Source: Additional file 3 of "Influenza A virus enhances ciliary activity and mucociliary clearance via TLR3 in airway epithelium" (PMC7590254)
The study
The authors keep pieces of trachea from wild-type and TLR3-knockout BALB/c mice in short-term organ culture, with or without influenza A virus, the TLR3 ligand polyI:C or other reagents, and measure the beating of airway cilia and the flow the cilia drive.

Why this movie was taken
It is the control, wild-type tracheal epithelium kept in culture medium without virus; a companion movie shows wild-type trachea after 1 h with virus. The tips of the cilia were labelled with Indian ink diluted 1:100 in culture medium, so that the movement of ink-labelled tips reports ciliary movement. There is no fluorescent marker. Single greyscale panel, recorded with a high-speed camera at 300 frames per second at room temperature (23–28 °C). The file has 301 frames, about 1 s if each is one camera frame, but this is not stated and some frames appear to be duplicates. No clock or scale bar is printed.

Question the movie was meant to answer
How do ink-labelled cilia tips move in uninfected tracheal epithelium: how often, how far, and how fast in each direction?

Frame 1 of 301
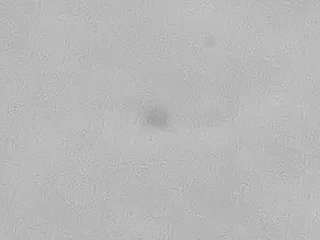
The subject is the lining of a wild-type mouse trachea, kept alive in culture medium without virus. In airway epithelium generally, each multiciliated cell carries a few hundred motile cilia, several micrometres long. Dynein motors burn ATP to slide the microtubule doublets of the 9+2 axoneme, and constraints on that sliding turn it into bending. Each cilium sweeps through a fast, extended effective stroke, then returns more slowly, bent closer to the cell surface. This asymmetry, shared across cells by planar polarity, drives fluid and mucus toward the larynx and clears inhaled particles and pathogens. This movie sets the uninfected baseline for asking whether influenza virus, or double-stranded RNA sensed by TLR3, alters the beat: its frequency, amplitude and the speed of each stroke.

The cilia themselves are not resolved here; ink provides the contrast. One diffuse dark patch is probably ink held on the tips of one or a few neighbouring cilia, so it should report their motion, though ink loose in the fluid or on mucus could look similar. Its blur may reflect defocus or movement during exposure. A single frame cannot show whether these cilia are beating, or in which stroke; repeated return of the patch along one path would support attachment to beating tips.

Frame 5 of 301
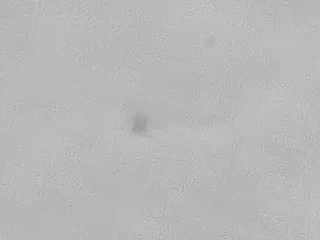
The ink-labelled tips are moving, which fits active ciliary bending: the patch travels about its own width in one direction, without reversing, while a fainter spot elsewhere stays put. That argues against the whole tissue or camera shifting, although the fixed spot could be dirt on the optics. If each file frame is one camera frame, this takes about 13 ms. Beneath the ink, dynein arms are probably sliding doublets on one side of the axoneme, bending the shafts and carrying the tips along.

The steps are fairly even and show no clear burst or stop, so this looks like part of one stroke. It cannot yet be called effective or recovery: that needs the opposite stroke for comparison, and the patch has not turned back. Loose ink carried by flow could also make a short one-way movement. The patch becomes somewhat more compact, perhaps because the tips change height or gather, but motion blur and compression make this uncertain.

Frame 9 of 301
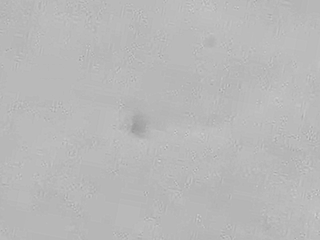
The ink-labelled tips have reached one end of their sweep and have just begun to turn back. They slow over frames 5–7, reach their furthest point near frame 7, and by frame 9 have edged back by a small fraction of the patch's width. The earlier sweep was about one patch width, so this is a near-stop with a first hint of reversal. If each file frame is one camera frame, slowing, stopping and starting back together take about 13 ms.

In motile cilia generally, dynein activity must switch to the opposite side of the axoneme before the bend reverses, so tip speed falls to zero at each end of the sweep. These cilia are probably passing through that switch. Deceleration suits tethered tips better than ink carried by steady flow, although a snagged ink particle could also stop. Which stroke has ended remains unknown until the return can be timed.

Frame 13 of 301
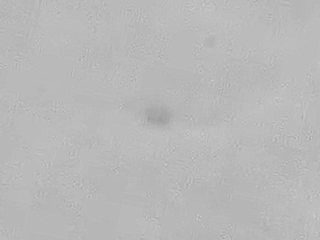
The ink-labelled tips have left the turning point and are sweeping back the way they came, moving off by more than the patch's compact width and shifting slightly sideways. A stop followed by a return is what tethered, beating cilia should show, and it weakens the idea of loose ink in steady flow. Underneath, dynein sliding has presumably switched to the opposite doublets.

The tips start slowly, make their largest step early in the interval, then advance less. That largest step covers over half as much again as any step of the first sweep, so this direction already looks faster. The first sweep was caught only in part, however, and frame blending blurs single steps, so neither stroke can be named from one comparison. Meanwhile the ink fades and spreads along the direction of travel, with a diffuse front running ahead of a denser trailing part. Labelled tips may be leaving at slightly different times or changing height, but motion blur could do the same.

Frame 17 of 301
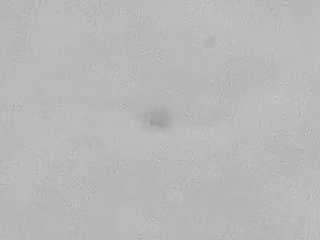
The ink-labelled tips have nearly stopped again, so the cilia are probably close to the other end of their sweep. After moving by more than a patch width in the previous interval, the patch now creeps only a small fraction of its width, with a sideways component, and does not turn back. The dense ink sits toward one edge of a paler halo, which could mean the tips are not all at the same point in the beat, although frame blending could also leave such a trail.

A second slowdown after a reversal supports tethered tips moving between two limits. Dynein-driven bending has probably run nearly to its limit here, before the next switch. Airway cilia in other work rest briefly at the end of the effective stroke, so a longer dwell at one limit might help identify the strokes. Neither dwell can be timed reliably yet, given possible duplicate frames, and beat frequency needs a completed cycle.

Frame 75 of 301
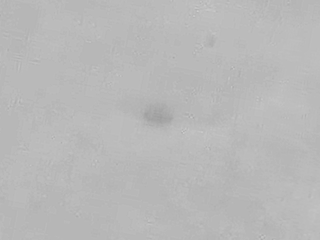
The labelled cilia are still beating several cycles later, with the ink tips retracing a sweep of about twice the width of the patch at its most compact. A sustained return to the same limits now makes tethered tips much more likely than loose ink. A cycle takes about 16 frames, or roughly 19 beats per second if every file frame is a camera frame. The tips advance in every frame in mid-stroke, so the file is not simply each camera frame shown twice.

The two strokes now differ. In the direction they took after the first turning point, the tips cross the middle four-fifths of the sweep in about 3 frames; they return over about 4 to 5, with slowing at both ends. The faster sweep is probably the effective stroke, so the earlier stop near frame 17 probably followed an effective stroke. The tips also return along a path displaced sideways by up to about a tenth of the sweep, making a narrow loop, as expected if dynein-driven bends differ between strokes. Ciliary height and flow direction are not visible, so this assignment rests on speed.

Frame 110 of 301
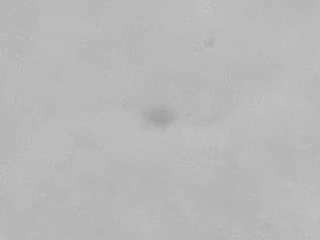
The labelled cilia keep the same beat about two cycles later. The ink tips return to nearly the same limits in about 16 frames, with no visible loss of rhythm or sweep, so dynein power and its side-to-side switching seem steady over this short span.

The difference between strokes holds. In the presumed effective stroke the tips cover more than half the sweep in about 2 frames, then creep to the limit; the middle four-fifths takes about 3 frames. The return is spread over about 5 to 6 frames, with a peak about seven-tenths as fast. Counted from limit to limit, including the rests, the two half-cycles look more alike, roughly 7 against 9 frames. The paths remain slightly separated, as expected if the axoneme bends differently each way.

The ink is compact and dark after the slow stroke, but broad and pale after the fast one. It broadens mainly along the beat axis and hardly across it, which favours tips fanning apart over plain defocus. Changes of tip height could still contribute, and stroke shape is unseen.

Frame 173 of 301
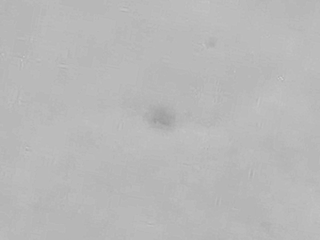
The labelled cilia hold their baseline rhythm. About four cycles after frame 110 the ink tips are back at the limit that ends the fast stroke, and a cycle still takes about 16 frames. Sweep length and limits have changed by no more than a few percent, so axonemal switching appears stable over this short span, with no sign of fatigue.

In this cycle the slow stroke starts gently: the tips cover about a third of the sweep in the first 4 frames, then cross most of the rest in the next 4. It peaks at a little over four-fifths of the speed of the fast stroke that follows, which is itself slower than usual here. The rests at the two limits are about equal, near 3 frames each, so this cycle does not show a longer rest after the presumed effective stroke. Differences of under a frame between cycles may come from how the file was encoded rather than from the cilia.

The ink again gathers into a narrow band across the beat axis before the fast stroke, then spreads along it afterwards. Neighbouring tips probably bunch and fan out, although focus could contribute.

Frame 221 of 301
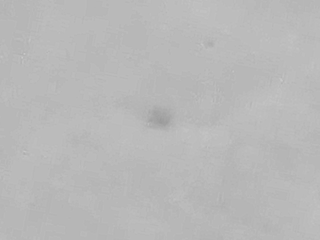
The labelled cilia keep their uninfected baseline beat. After about three more cycles the ink tips are again at the limit after the fast stroke, following a 16-frame cycle with an unchanged sweep length. That is still about 19 beats per second if every file frame is a camera frame.

In this cycle the fast stroke covers nearly nine-tenths of the sweep in 4 frames, while the opposite stroke spreads a similar distance over about 6, peaking at roughly 70% of that speed. The tips stay near the limit for about 4 to 5 frames after the fast stroke and about 3 to 4 at the other end. A somewhat longer rest there favours the fast sweep being effective: dyneins may wait before starting the recovery bend. The difference is only about one frame, and without visible flow the assignment remains an inference.

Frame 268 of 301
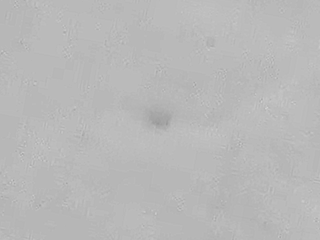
The labelled cilia keep the same baseline beat, about three cycles on. The ink tips again sit at the limit after the presumed effective stroke, about 5% of the sweep short of where they stood at frame 221, and the latest cycle still takes about 16 frames. The opposite limit has moved a little the same way, so sweep length is unchanged. ATP-driven sliding and its switching therefore appear steady across the roughly 17 cycles so far.

In this cycle the fast stroke covers nearly 90% of the sweep in 4 frames. The opposite stroke eases off over 2 frames, covering about a fifth, then covers nearly 80% in the next 4. Measured over 2 frames it peaks at about seven-tenths of the fast stroke's speed; averaged over 4 frames the two come closer, near nine-tenths, because that window is as long as the fast stroke itself. The gentle start after the rest persists, perhaps because the recovery bend builds up gradually. With one labelled patch, coordination between neighbouring cells remains untested.

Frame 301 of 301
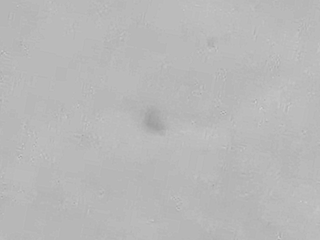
The labelled cilia end the movie still beating at their uninfected baseline, now early in the slower stroke, probably recovery. After about two more cycles, the ink tips have left the limit that follows the fast stroke and covered roughly a fifth of the sweep. They stood close to this point 16 frames earlier, so the cycle length is unchanged.

In the latest cycles the fast stroke again covers about 90% of the sweep in 4 frames, and the tips then linger about 4 to 5 frames. The middle four-fifths of the return takes about 4 to 5, starting gently and peaking at about seven-tenths of the fast speed, followed by a rest of about 3 to 4 frames.

Over roughly 19 cycles, dynein-driven bending shows no visible fatigue: about 19 beats per second if each file frame is a camera frame, with a sweep that varies by only a few percent. The whole sweep has shifted by about a tenth of its length in the recovery direction during the second half of the movie while the background stayed still, perhaps from ink redistributing among tips. Absolute amplitude and speed need a scale. Which stroke propels fluid remains inferred, and any viral effect needs the companion movie.

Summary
Multiciliated cells in this uninfected wild-type trachea beat their cilia without visible fatigue, tracked through ink probably held on the tips of one or a few neighbours. Dynein motors are known to burn ATP to slide axonemal doublets, then switch sides to reverse the bend. The tips reached one turning point near frame 7, had swept back by about frame 13, rested there to about frame 17, and repeated this to frame 301. They visit one side of the sweep 19 times, about 15.7 frames apart. If each file frame is one camera frame, a cycle lasts about 52 ms and the movie about 1 s.

Each cycle has a fast sweep (about 10 ms for its middle four-fifths), a rest (about 14 ms), a slower return (about 16 ms) and a second, slightly shorter rest (about 12 ms). The fast sweep is probably the effective stroke, which in airways pushes fluid and mucus toward the larynx; isolated mouse tracheal cilia also have a faster effective than recovery stroke (PMC6197291). Neither flow nor cilium shape is visible, so that remains an inference.

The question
This movie answers it partly. Frequency is clearest: 19 beats per second in this patch. The tips advance in every frame of every stroke, so the file is not a doubled one; the few repeated frames fall at the rests. Control BALB/c trachea recorded the same way gave 10.5–23 beats per second (PMC9080152), which fits one file frame per camera frame.

The tips travel about twice the compact width of the ink patch, with a sweep that varies by about 3%, but without a scale bar this cannot become micrometres. Similar control preparations gave 4.2–4.6 µm (PMC9080152). Speed differs by direction: the fast sweep covers about 90% of the distance in 4 frames, while the return peaks at about 0.7–0.75 of the fast speed on average. The published recovery-to-effective ratio in controls is close to 0.8 (PMC9080152). Frame blending and encoding limit the single-cycle values.

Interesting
1. The tips rest slightly longer after the fast sweep (about 4.2 frames versus 3.6, in 16 of 18 cycles), then start back gently. The dynein switch into recovery may be a little slower than the opposite one. Only moderately sure: the difference is under one frame and the file's encoding could distort it. Test with side-view recording at 1,000 frames per second or more, with beads showing flow direction.

2. The ink forms a narrow band across the beat axis before the fast sweep, and becomes about half as wide again along that axis afterwards, with its width across the axis unchanged. Neighbouring tips may bunch and fan out, perhaps through small phase differences or unequal sweeps. Spreading along one axis only argues against simple defocus, but the cause is uncertain. Test by imaging several focal planes and labelling single tips.

3. Beat intervals vary by only about 2% over 18 cycles, near the measurement limit. Hydrodynamic coupling among many cilia may steady the rhythm. The regularity is fairly sure; the cause is a guess. Test by comparing isolated ciliated cells with intact epithelium, and medium of raised viscosity, over longer recordings.

